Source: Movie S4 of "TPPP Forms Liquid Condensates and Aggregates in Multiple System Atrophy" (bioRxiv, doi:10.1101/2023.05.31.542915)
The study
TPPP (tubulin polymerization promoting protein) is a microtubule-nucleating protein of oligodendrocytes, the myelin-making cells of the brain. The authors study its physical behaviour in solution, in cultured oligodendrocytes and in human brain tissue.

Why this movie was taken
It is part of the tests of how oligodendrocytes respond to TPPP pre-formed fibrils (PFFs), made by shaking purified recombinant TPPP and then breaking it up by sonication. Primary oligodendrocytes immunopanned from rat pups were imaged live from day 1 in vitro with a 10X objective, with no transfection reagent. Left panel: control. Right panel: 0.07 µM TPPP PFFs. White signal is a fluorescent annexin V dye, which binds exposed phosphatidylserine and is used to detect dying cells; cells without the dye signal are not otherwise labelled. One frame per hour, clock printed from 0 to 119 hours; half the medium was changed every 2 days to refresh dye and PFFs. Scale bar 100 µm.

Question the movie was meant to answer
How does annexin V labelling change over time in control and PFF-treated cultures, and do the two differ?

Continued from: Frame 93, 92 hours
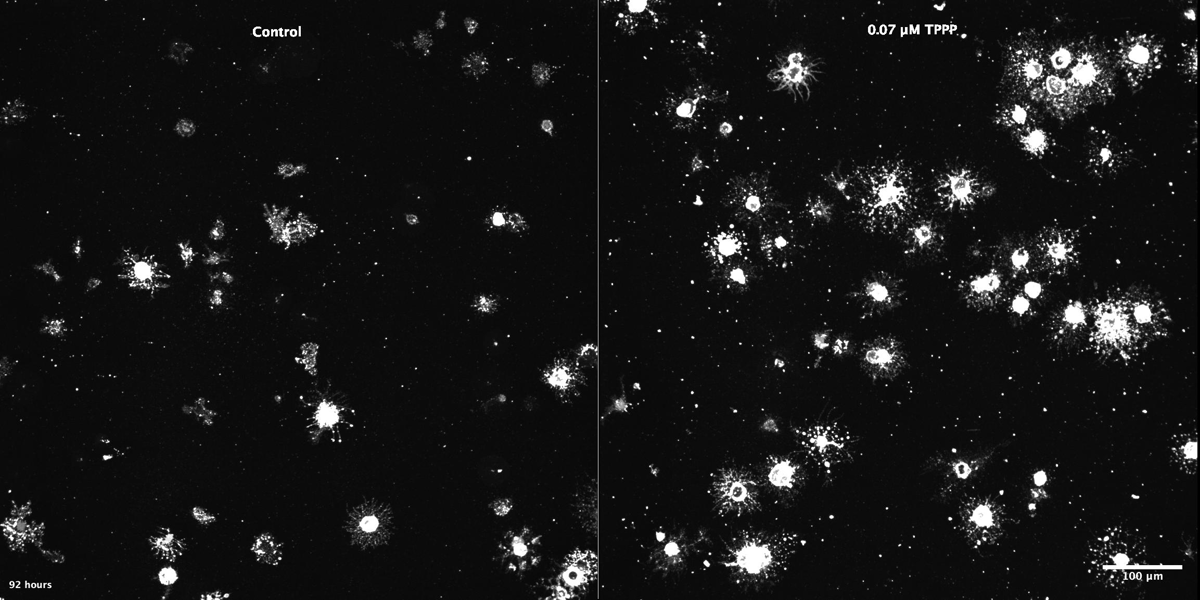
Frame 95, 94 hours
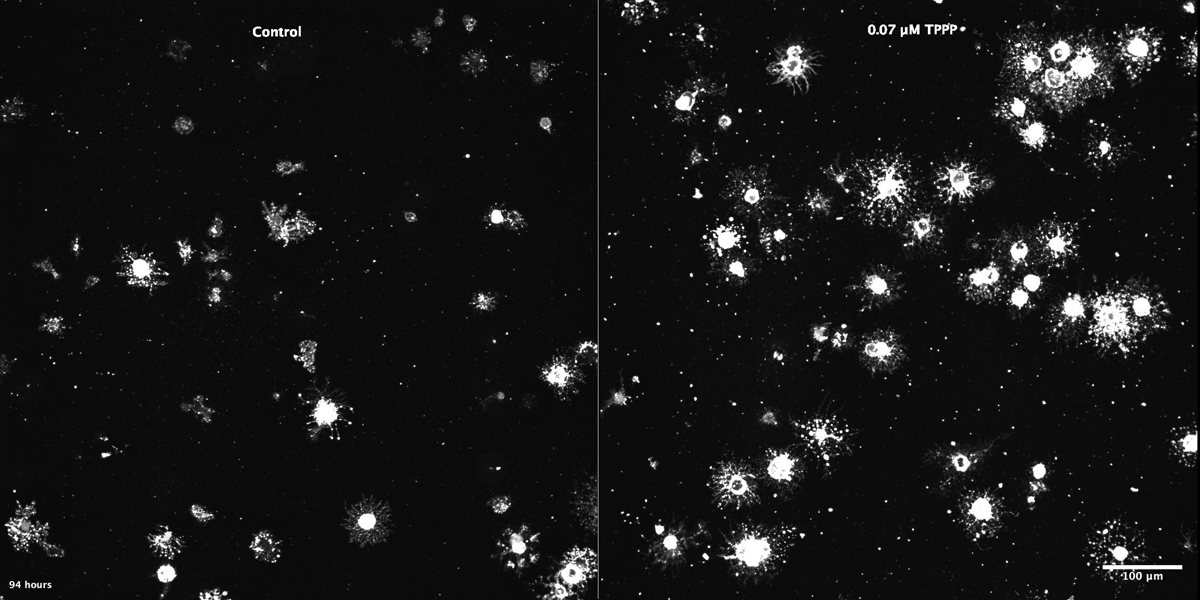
Neither culture shows a clear new death in these two hours. At the recent pace of four or five progressing cells per 15 hours in the PFF culture, and two or three in the control, fewer than one would be expected in either, so this lull does not show that killing has stopped.

Dead PFF-culture cells keep their filled bodies, rings and beaded arbors in almost the same arrangement, and the long-blebbed cell still has its curved processes. Partly labelled cells, including the small faint ring beside a strongly branched cell, do not advance. Control remnants are equally stable. Fragmented arbors therefore stay attached where the cells died, probably because immunopanning leaves few phagocytes such as microglia to clear them. Both fields shift slightly together, carrying a bright PFF-culture cell at the upper edge mostly out of view, so its loss is not clearance. The large PFF excess still reflects accumulated death.

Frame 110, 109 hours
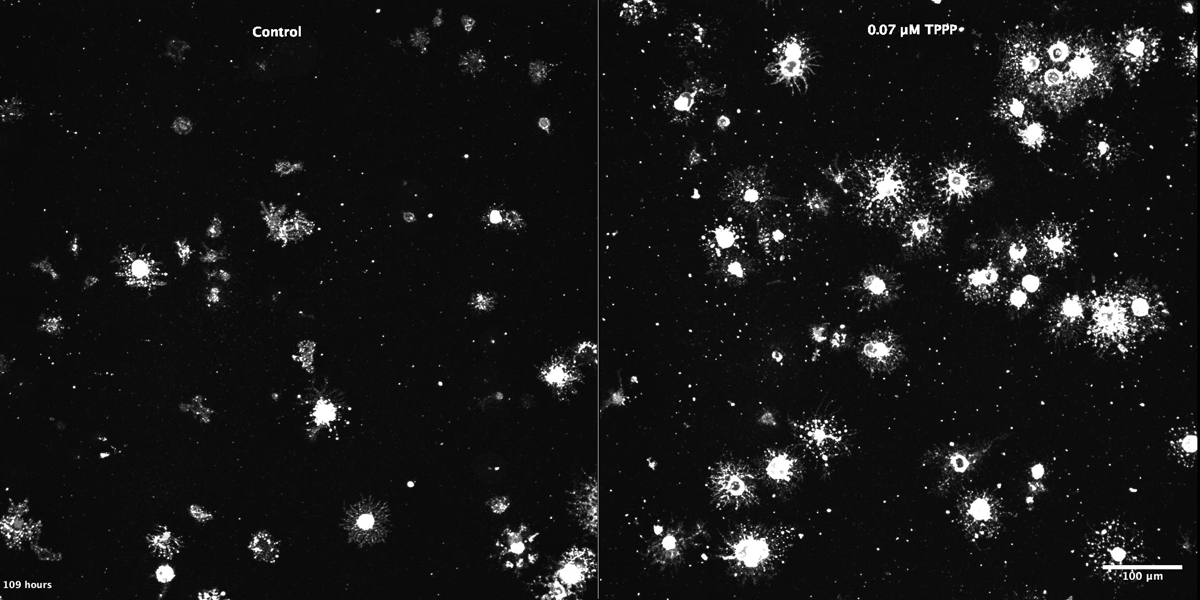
The PFF culture has now nearly stopped producing new annexin V-labelled deaths. At its earlier pace, four or five cells should have progressed over these 15 hours, but only one changes clearly. This long lull is therefore better evidence of slowing than the last two hours were. The cells most prone to die may already have done so, or the survivors may be more resistant; without a live-cell label, these cannot be told apart. If fibrils were refreshed near 96 hours as scheduled, the new dose brought no visible burst.

The exception is the long-blebbed cell: its upper rounded part fills by about 99–102 hours while its lower ring and curved processes persist, so dye access probably increases piecemeal even within one dying cell or tight pair.

In the control, a ringed body near the lower edge becomes filled. Two compact round bodies also appear, one at 98 and one at 104 hours, each at full brightness within a single hour and without later growth. They are probably detached bodies or debris that settled, since patches on dying cells usually spread. Beaded arbors and old remnants otherwise persist in both cultures, preserving the accumulated PFF excess.

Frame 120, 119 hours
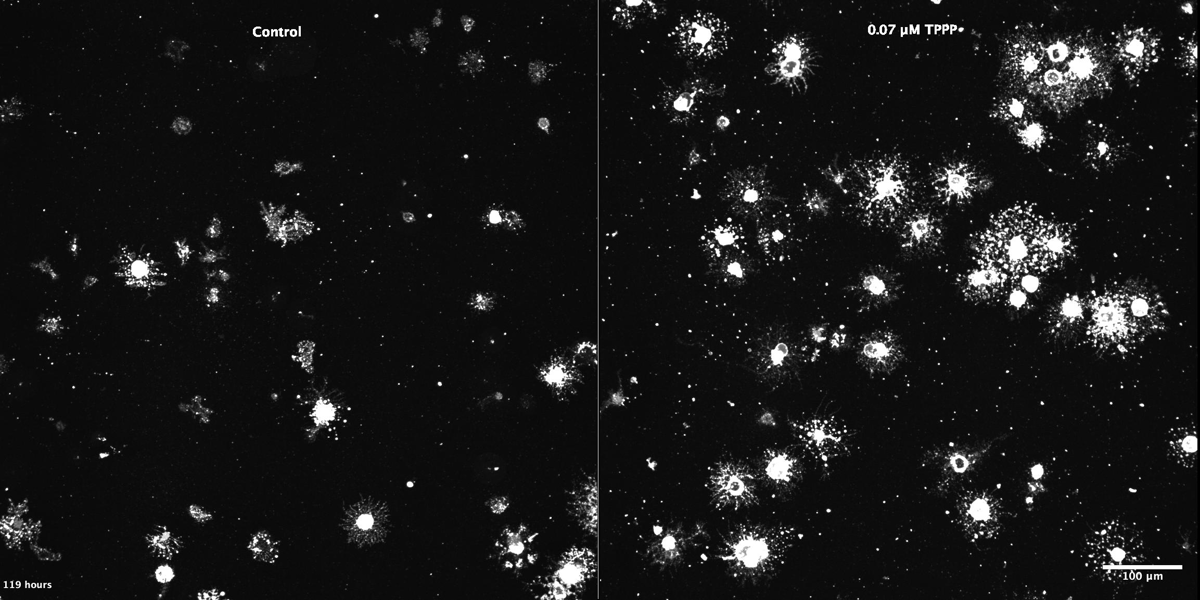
Deaths resume in the PFF culture while the control stays essentially unchanged, so the lull to 109 hours was a pause between infrequent deaths, not the near-end I suggested. Three PFF-culture cells complete labelling in 10 hours, close to the earlier four or five per 15.

All three carried partial annexin V first. A small ring is filled by 111 hours with a fine radiating arbor, then gains a rounded balloon, probably swelling membrane. A cell near the upper edge fills between 111 and 112 hours. A crescent cell among older dead neighbours holds until 112, then by 114 reveals a granular arbor over 100 µm wide that coarsens into separate beads by 116. Rupture probably admitted dye just before its processes or membrane sheets broke into vesicles; the small ring's arbor stays finer.

Over the movie, annexin V accumulates far more with PFFs, through a death route also seen in controls. Without live-cell counts or replicates, this field alone cannot give the fraction killed or prove that fibrils caused it.

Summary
Oligodendrocytes keep phosphatidylserine on the inner leaflet of their plasma membrane, so annexin V marks cells that have exposed it or ruptured. Both cultures began with labelled casualties, probably from isolation and plating, and with cells carrying only a small labelled patch. By 6–16 hours the PFF culture had gained many tiny labelled points, about 3–4 µm across. Most stayed single and in place to the end, so they were probably shed blebs, vesicles or dye on fibril clumps rather than dying cells. From about 20 hours, patched cells progressed through crescents and rings to filled bodies, most often in the PFF culture. Its deaths peaked between about 47 and 77 hours, slowed by 92, nearly paused to 109, then resumed by 119. Partial exposure lasted from hours to more than four days; in many cells it ended within one hour, probably by membrane rupture, revealing the arbor. Many of these cells had therefore extended processes before they died, and several arbors broke from continuous branches into beads within hours. Control cells followed the same route less often. Most remnants stayed in place, probably because few phagocytes were present, so the label accumulated.

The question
Annexin V labelling rises modestly in the control and strongly with PFFs. The labelled areas are about equal at 0 hours; by 119 hours the area has grown roughly 2.4-fold in the control, much of that in the first hour as existing remnants brightened, and roughly 10-fold with PFFs. About thirty PFF-culture cells progress to strong labelling, against about eight in the control. The difference in these two fields is clear and does not depend on the small field shifts or on the shared 14–19% brightening at 47 hours. Whether the fibrils are responsible is answered only partly. Of 32 followed PFF-culture deaths, 25 were at places already labelled at 0 hours, where about 5 would be expected by chance, and the PFF field began with more compact labelled bodies (about 65 against 47). Fibrils may therefore have hastened the death of already stressed cells, or the fields may have started unequal. There is one field per condition, no live-cell count and no control with monomeric TPPP or an unrelated fibril.

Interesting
1. A patch at 0 hours can precede sudden filling by one to more than four days, including in controls. This suggests a slow stage before rupture; it might be reversible, since reversible phosphatidylserine exposure has been reported in viable cells (PMC3610303). Patches need not mean apoptosis, because necrotic cells can also expose phosphatidylserine before they rupture (PMC10113483). I am fairly confident of the sequence, less of the mechanism. Imaging annexin V with a membrane-impermeant DNA dye and caspase reporter, with and without caspase inhibitors, would test it.

2. Arbors differ in their fate: some bead within hours, while the long-blebbed cell kept continuous processes for many hours. Differences in maturity or microtubule stability could explain this. The observation is solid, the explanation a guess. Live tubulin and membrane labels, with later MBP staining, would help.

3. Many PFF-culture deaths lie in tight groups, with neighbours labelling at different times. Dying cells might harm neighbours or pass on fibrils, but uneven plating could produce the same pattern. My confidence is low. Labelled PFFs and spatial statistics against all nuclei would test this.

